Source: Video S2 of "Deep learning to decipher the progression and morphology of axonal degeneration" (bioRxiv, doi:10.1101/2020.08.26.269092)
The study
The authors grow primary cortical neurons from E14 CD1 (ICR) mouse embryos in a microfluidic device whose microgrooves separate axons from cell bodies. They expose the isolated axons to hemin, a product of red blood cell lysis, as an in vitro model of hemorrhagic stroke, and analyse the films with a neural network (EntireAxon CNN) that assigns every pixel to a class.

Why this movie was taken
It is one of a series at 0, 50, 100 and 200 µM hemin; this one is 50 µM, the lowest hemin dose. Axons are unmyelinated and unlabelled. Left: phase-contrast recording. Right: the segmentation of the same field, with background black, axon dark grey, axonal swelling intermediate grey and axonal fragment light grey; these are the network's calls, not a stain. Recording began about 1 h after treatment, one frame every 30 min; the printed clock runs from 1.5 to 24.0 hours. Playback 7 frames/s. Scale bar 50 µm.

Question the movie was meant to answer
Does the form of the axons, and the area given to each class, change over a day in 50 µM hemin, and if so when and where?

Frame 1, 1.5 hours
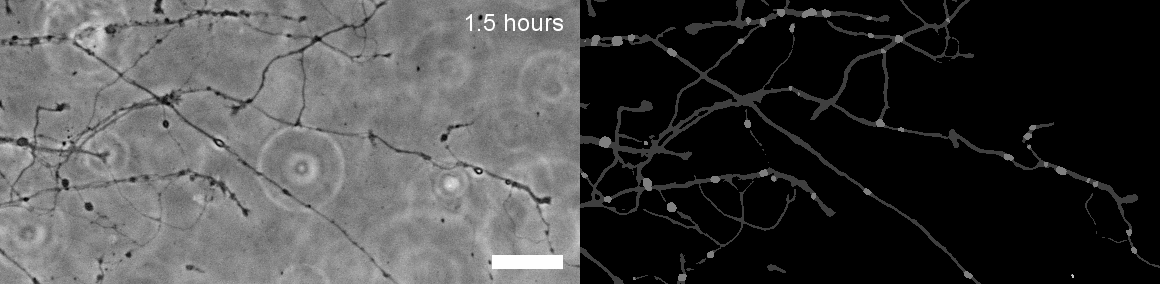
These are cortical axons cut off by microgrooves from the cell bodies that supply them, so each thin cylinder of cytoplasm depends on its microtubule tracks, on motors carrying mitochondria and membrane along them, and on local ATP production and calcium control. Hemin, the iron-porphyrin released from lysed red cells, is known from other work to load cells with iron and drive oxidative damage. If it harms these axons, transport and ionic balance could fail, cargo and water could collect in swellings, and the cytoskeleton could break down into fragments. The film asks whether 50 µM is enough to do this within a day.

At 1.5 hours the network is structurally intact: most axons run unbroken, some bundled side by side, others branching or crossing, and the segmentation calls nearly all of their length axon. Several end in broadened or splayed tips that look like growth cones, so these axons were probably still capable of extending. Round swellings already bead some axons, including a large one in line with its shaft, while almost nothing is called fragment. Because hemin is already present, those beads could be early injury or ordinary varicosities and cargo clusters of cultured axons; only their later growth or loss can tell.

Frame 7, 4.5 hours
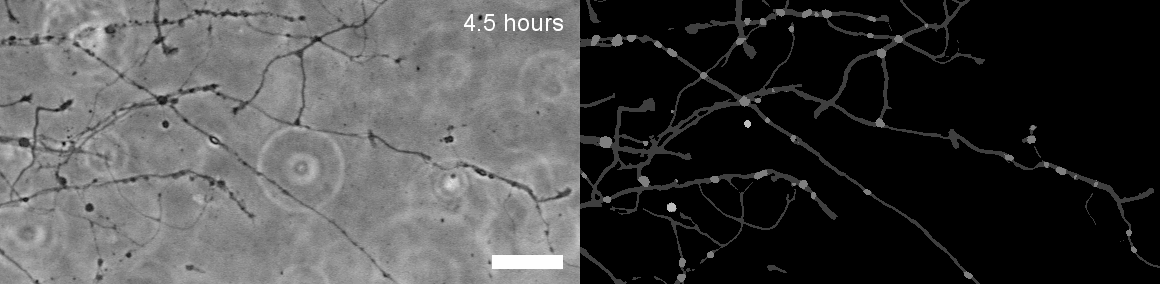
Axons still build their tips vigorously, so 50 µM hemin has not yet stopped membrane supply or cytoskeletal assembly there. One growth cone descends about 30 µm across the upper axon, most of it before 2.5 hours. Another leaves the main crossing and runs about 28 µm along a neighbouring axon, probably using it as a substrate. The far end of the long branched axon gains about 14 µm.

Failure has nevertheless begun in one fine neurite. The outer arm of the small side branch near the far end breaks by about 4.0 hours into short dashes that stay in place, while its root remains as a compact round body. This could be early injury or ordinary pruning.

The shafts stay continuous, but some nearer the main crossing already fade between small thickenings, and swelling calls grow by about 16%. The thread below the isolated bead drops out of the segmentation yet is only borderline in phase contrast, so its loss is uncertain. The two new fragment calls fall on round bodies present from the start and are reclassifications, not broken trunks.

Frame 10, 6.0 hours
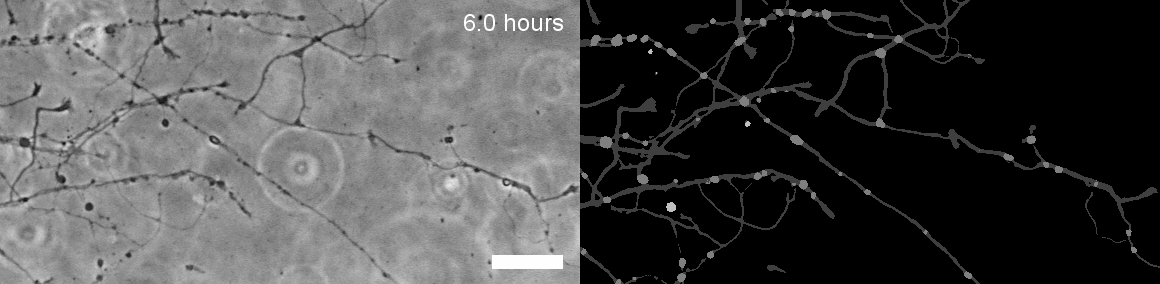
Growth at the tips now coexists with early beading of the shafts. The far tip of the long branched axon gains a few micrometres and reaches the limit of view; the growth cone beyond the main crossing adds about 7 µm, and a splayed tip on the opposite side of the network advances by a similar amount.

The diagonal axon, almost smooth at the start, is resolving into small beads joined by fainter links near the main crossing, and several neighbouring shafts do the same; swelling calls now cover about 30% more area than at 1.5 hours. The long branched axon's shaft keeps its contrast in the same frames, so this is not a loss of focus. Local cytoplasm is probably gathering where microtubule support or transport is weakening.

In the branched axon's shaft, a rounded body with a pale centre shifts nearly 20 µm toward the tip, then almost stops by 5.5 hours. It is probably a large vacuole or membrane packet, though a bead sliding over the surface is possible. A similar ring on the diagonal axon, there since 1.5 hours, stays put. No trunk breaks and new fragment calls are tiny.

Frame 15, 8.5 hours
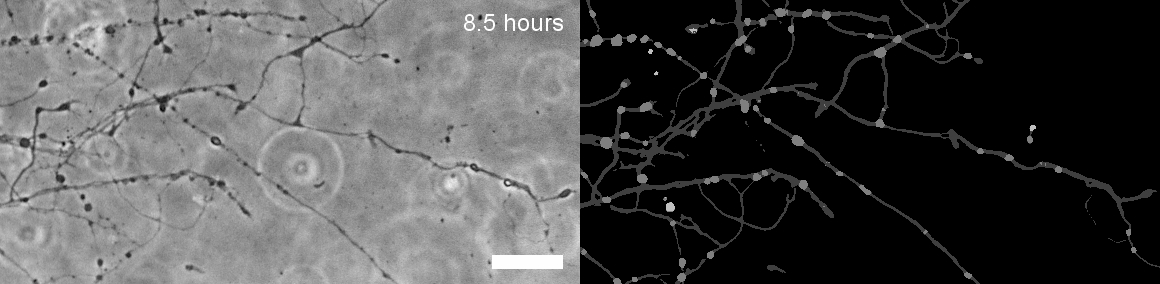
Growth cones are now giving way while shaft beading spreads. The cone that descended across the upper axon rounds into a bulb by 7.0 hours, a splayed tip on the side presumably nearest the microgrooves does so by 7.5, and the far tip of the branched axon becomes clubbed and slips back a few micrometres. Only the cone beyond the main crossing still gains about 5 µm. Rounding of three tips within 1.5 hours suggests failing adhesion or cytoskeletal support, perhaps from hemin, though untreated cones also stall.

The diagonal axon near the crossing is now a row of beads on faint links; about a fifth of its length is called swelling, against a twentieth at the start. Total swelling area is up by about 64%, and axon area has begun to fall.

On the branched axon's side process, the compact body splits after 7.0 hours: a bulb travels about 20 µm down the thread to the shaft within an hour, then slides some 5 µm toward the tip as a pale-centred ring. The body left behind is called fragment. The isolated bead below the main crossing moves about 9 µm inward by 6.5 hours and merges, so it had never detached.

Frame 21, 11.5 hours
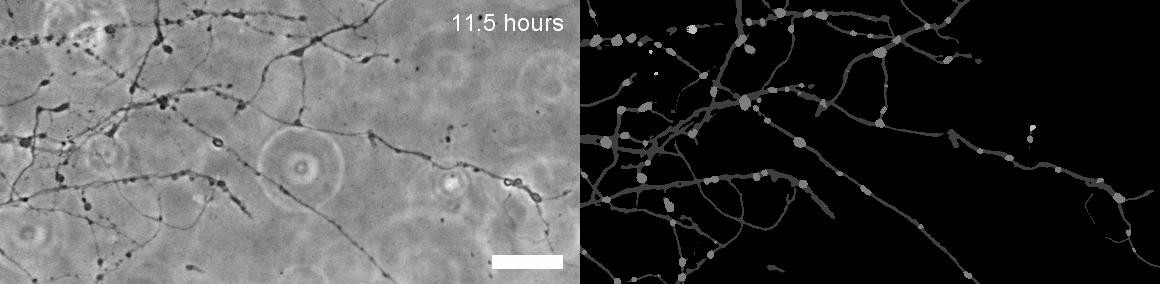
Several axon ends fail almost together. The clubbed bulb on the branched axon, which had crept back a few micrometres, moves about 14 µm into the fork between 10.0 and 10.5 hours and forms a large swelling there. The thin arm stays in place, so cytoplasm has drained out of it and the arm has not collapsed. In that half hour a terminal bead in the upper network pulls back about 11 µm, also leaving a remnant. The cone beyond the main crossing, still a compact tip at 10.0, is a faint thread by 10.5 and separate beads by 11.0. Such synchrony suggests a shared loss of adhesion or microtubule support, with actomyosin tension driving contents back; hemin could cause it.

The pale-centred ring from the side process slides about 30 µm toward the tip, fastest from 9.5 to 11.0 hours. It passes a dark swelling already in the shaft, skirts the stationary ring and settles just beyond, without fusing. It probably rides the surface or a bundled neighbour.

A round body on the proximal side of the network reverts from fragment to swelling call. Swelling area is now about 90% above the start, with little added fragment.

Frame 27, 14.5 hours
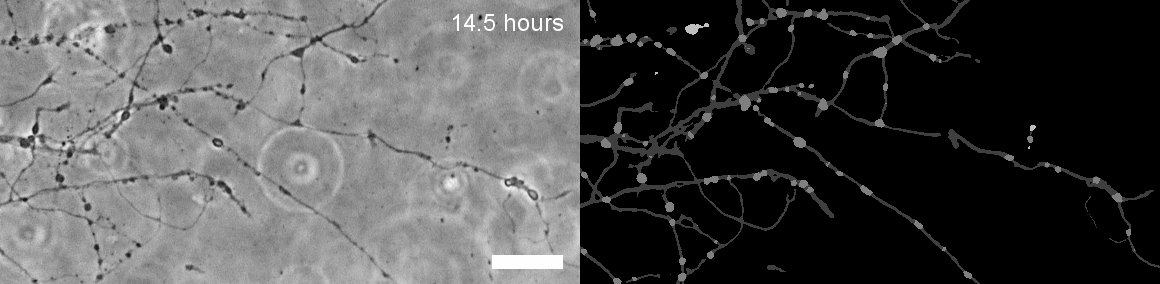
These axons are redistributing swollen cytoplasm without losing shaft length. In the hooked side branch near the microgrooves, the body on the outer arm shrinks from 12.0 hours, the bend swells at 12.5 to 13.0, and by 13.5 the swelling lies on the limb nearer the trunk. The emptied arm keeps its tip position, so contents passed trunkward by tension-driven flow or retrograde transport, not by withdrawal of the branch. Beside the main crossing, a swelling appears at 12.5 hours about 17 µm from a shrinking one, possibly the same material. On the limb linking the two upper junctions, a bead climbs about 18 µm toward the upper one by 15.0 hours, most of it after 13.0.

On the branched axon, a small dark body moves tipward after 12.0 hours and reaches the paired rings, which stay where they were. The swelling at the fork separately becomes pale-centred at 13.5 hours, consistent with vacuolation.

Overall, swelling and axon areas have barely changed since 11.5 hours, so material is moving more than new swelling is forming. The main fragment call enlarges over an old bright patch without visible axon breakage.

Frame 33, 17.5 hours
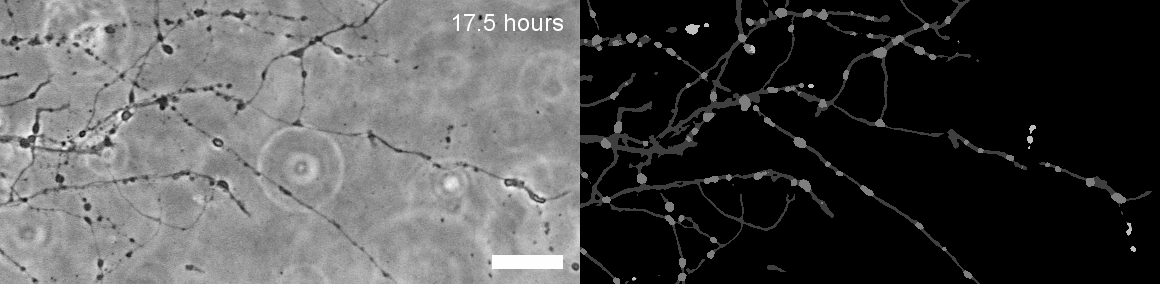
Continuity now fails along the long branched axon. At its far end, a ring-shaped body comes into view along the terminal thread at 15.5 hours and a fine side loop is lost. The thread shows gaps by 16.5 and by 17.0 is a row of specks called fragment, with matching dark bodies in phase contrast. The shaft itself also opens: a gap of about 5 µm at 16.5 hours, widening to roughly 9 µm, appears where a thin curved stretch crosses bright debris. The halo there makes phase contrast hard to read, but the link fades too. Stretch or cytoskeletal failure could cause both.

Nearer the microgrooves, axons still grow. A new neurite enters the field at 15.5 hours and advances about 13 µm by 17.5. Beside it a swelling is replaced after 16.0 hours by one nearly 10 µm further from the tip, consistent with retrograde flow. Beyond the upper crossing, a bead shifts about 14 µm back along its axon, mostly between 15.5 and 16.0 hours.

Axon area is now about 20% below the start, whereas partial relabelling of an unchanged round body adds fragment without new breakage. Breakdown therefore remains local.

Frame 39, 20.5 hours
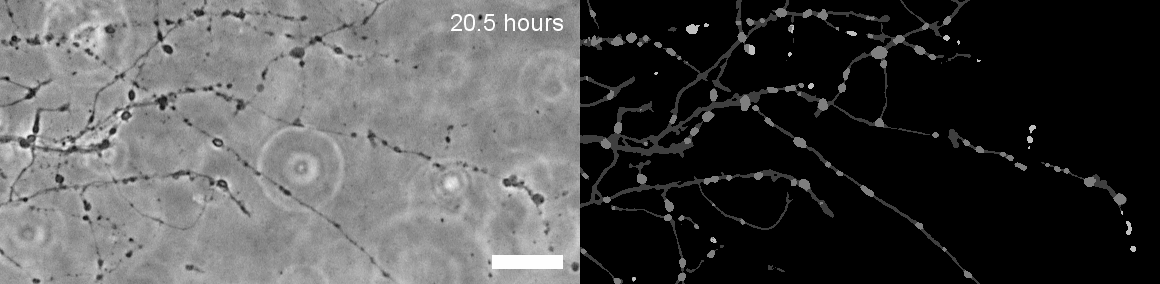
Breakdown spreads across the distal network. The slender neurite joining the upper axon to the main crossing is continuous at 18.0 hours, loses its junction by 18.5 and is dashes and beads by 19.0. Fine processes near the microgrooves break up too, and the arm beyond the far fork loses its axon call at 19.0. The long branched axon, the last smooth shaft, beads abruptly: swelling calls rise from about 17% to 32% of its length, on links that fade.

Around the upper crossing, the bead climbing the connecting limb reaches the junction by about 18.5 hours and stops. The junction itself then balloons into a large, paler sphere, and a new swelling on the looping branch at 19.0 does the same, suggesting uptake of water as ionic control fails. Microtubule loss under membrane tension, with calcium entry or energy failure, would fit this second wave of pearling. Its near-simultaneous onset favours shared injury, with hemin a plausible but unproven cause.

The diagonal axon remains beaded as before. Near the microgrooves, however, the newly arrived neurite reaches its neighbour by 19.0 hours and thickens by 19.5, so growth persists there.

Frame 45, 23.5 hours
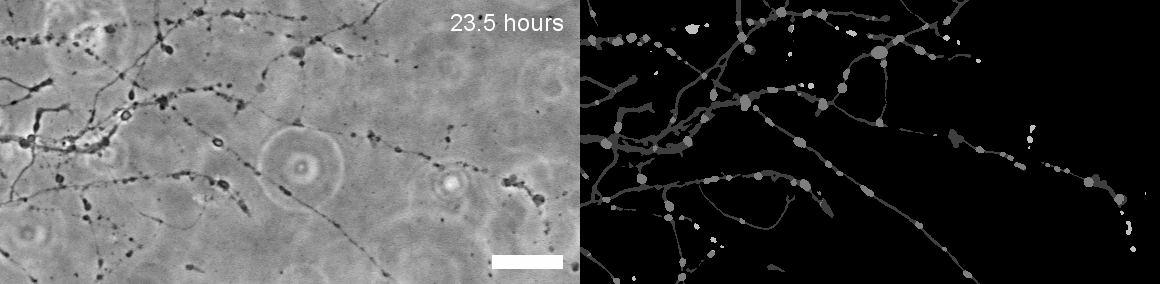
The axons have split into two states. In the distal network, the beads and debris left by the breakdown hardly move, and axon, swelling and fragment areas have nearly levelled off. Transport and tension there are probably largely spent. The main addition is on the fine stretch beyond the junction with the looping branch, where the axon call thins into dashes by 23.5 hours, probably one more weak link failing.

Nearer the microgrooves, material still moves. In the hooked branch, the swelling near the tip holds until 21.5 hours, spreads along the outer limb from 22.0, and by 23.5 has thickened the bend and inner limb, again without shortening the branch. Between 21.5 and 22.5 hours a dark bead travels about 14 µm away from the paired axons above the main crossing, and by 23.5 it meets the bulb beside the upper axon, too directed for drifting debris and probably carried along a very faint thread. Where the late-arriving neurite joined its neighbour, swollen cytoplasm stretches into a thick shared tip.

This contrast fits distally biased injury, with proximal segments perhaps still supplied from the cell bodies. Hemin remains a plausible but unproven cause.

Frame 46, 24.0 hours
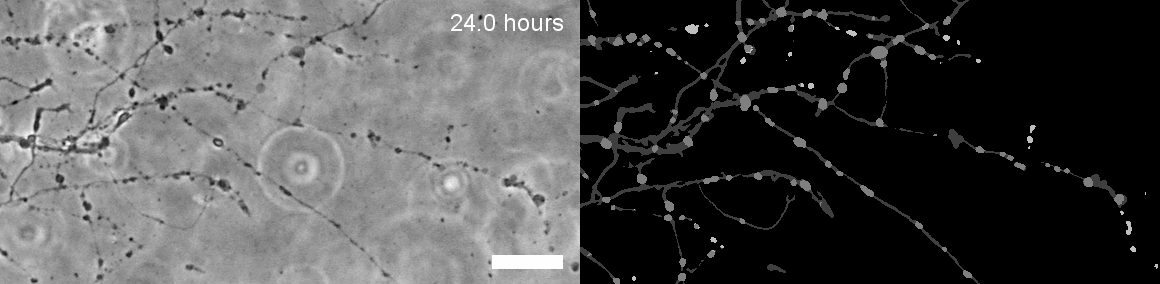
The distal axons are static over this last half hour, but the last healthy-looking segments are not. Near the microgrooves, the late-growing neurite, smooth at 23.5 hours, becomes a row of fine beads by 24.0, and the neighbour it joined becomes patchier. Beside the main crossing a ring-shaped swelling draws out along its axon. Beading can therefore appear within 30 minutes, although one frame cannot show whether it lasts. The obvious new fragment call, beside the upper axon, marks where a mobile bead sat at 22.5 to 23.0 hours; by 24.0 that bead has joined a bulb, so the call is out of date and no fresh break is seen.

Over the day, tips grew first, but many shafts beaded between about 3 and 9 hours. Tips rounded from 6 to 7.5 and withdrew around 10, and fragmentation followed mainly from 16.5. Degeneration at 50 µM is thus early in swelling, late in breakage, and strongest in thin and distal neurites. Axons in the untreated film keep growing with almost no fragment calls, which makes hemin the likely cause, though the two fields differ in density.

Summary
The microgrooves keep these cortical axons apart from their cell bodies, so their long shafts depend on microtubules, motor transport, local ATP and calcium control. Until about 6 hours growth cones advance, two of them by about 30 µm in three hours, while one fine branch breaks into dashes by 4.0 hours. Between about 3 and 9 hours the diagonal axon and several neighbours turn from nearly smooth into beads on faint links. Growth cones round up from 6.0 to 7.5 hours. Between 10.0 and 11.0 hours three axon ends withdraw or break up, including a bulb that empties into the fork of the long branched axon and leaves a thin arm. Swollen material then shifts, mostly trunkward. From 16.5 hours the branched axon loses continuity at its terminal thread and apparently at a thin stretch of shaft; from 18 hours its remaining shaft beads and other fine neurites break. The distal network is static by 20.5 hours. Nearer the microgrooves a new neurite still grows in from 15.5 to 19 hours, then beads at 24.0. Lost microtubule support, with calcium entry or energy failure, probably underlies the beading, but none of these was measured.

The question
Yes, both form and class area change, in stages. Area called swelling rises from 4.5 hours, is 64% above the start at 8.5 and 90% at 11.5, and ends at 113%. Axon area is steady until about 7.5 hours, then falls, fastest between 16 and 20 hours, to 30% below the start. Fragment rises mainly after 16 hours but ends at only about 4.5% of all classified area. Beading appears first around the main crossing; breakage is mainly in thin and distal neurites. The masks follow this imperfectly: some fragment calls are relabelled round bodies, an old bright patch or a place a bead has already left, and faint links are still called axon.

In the untreated film, axons extend all day, axon area grows 3.7-fold, fragment calls are almost absent and the share called swelling falls from 18% to 13%. In this film that share rises from 13% to 31%. Hemin is therefore the likely cause of the overall loss. However, the control field is much sparser, and one of its axons also gained beads while the network grew, so beading alone is not proof of hemin injury.

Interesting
First, many shafts bead hours before they break, and the branched axon beads only at about 18 hours. In other cultured central neurons, swellings can form quickly through calcium entry and microtubule destabilisation and partly reverse (PMC7886671). The early beads might therefore be a recoverable stage. I am confident of the two waves, not of recovery. Washing out hemin at 9 hours, with calcium and microtubule reporters, would test it.

Second, swollen cytoplasm passes trunkward through the hooked branch at 12 to 13.5 hours and again from 22 hours, while the branch keeps its length. Tension-driven flow or retrograde transport could explain this; I am fairly sure of the movement. Sparse cytosolic GFP, mitochondrial tracking and dynein or myosin inhibition would test it.

Third, the axon ends failing at 10 to 11 hours and the breakage from 16.5 suggest shared thresholds. In sympathetic axons, mitochondrial impairment depletes NMNAT2 and activates SARM1 (PMC7611775); in sensory axons, SARM1 causes ATP loss before calcium entry (PMC8612704). Hemin toxicity to cortical neurons is reduced when neuronal iron is lowered (PMC5440571). Whether these meet here is a guess. ATP and calcium reporters, SARM1 knockout and iron chelation, with fields matched for density at every dose, would test it.

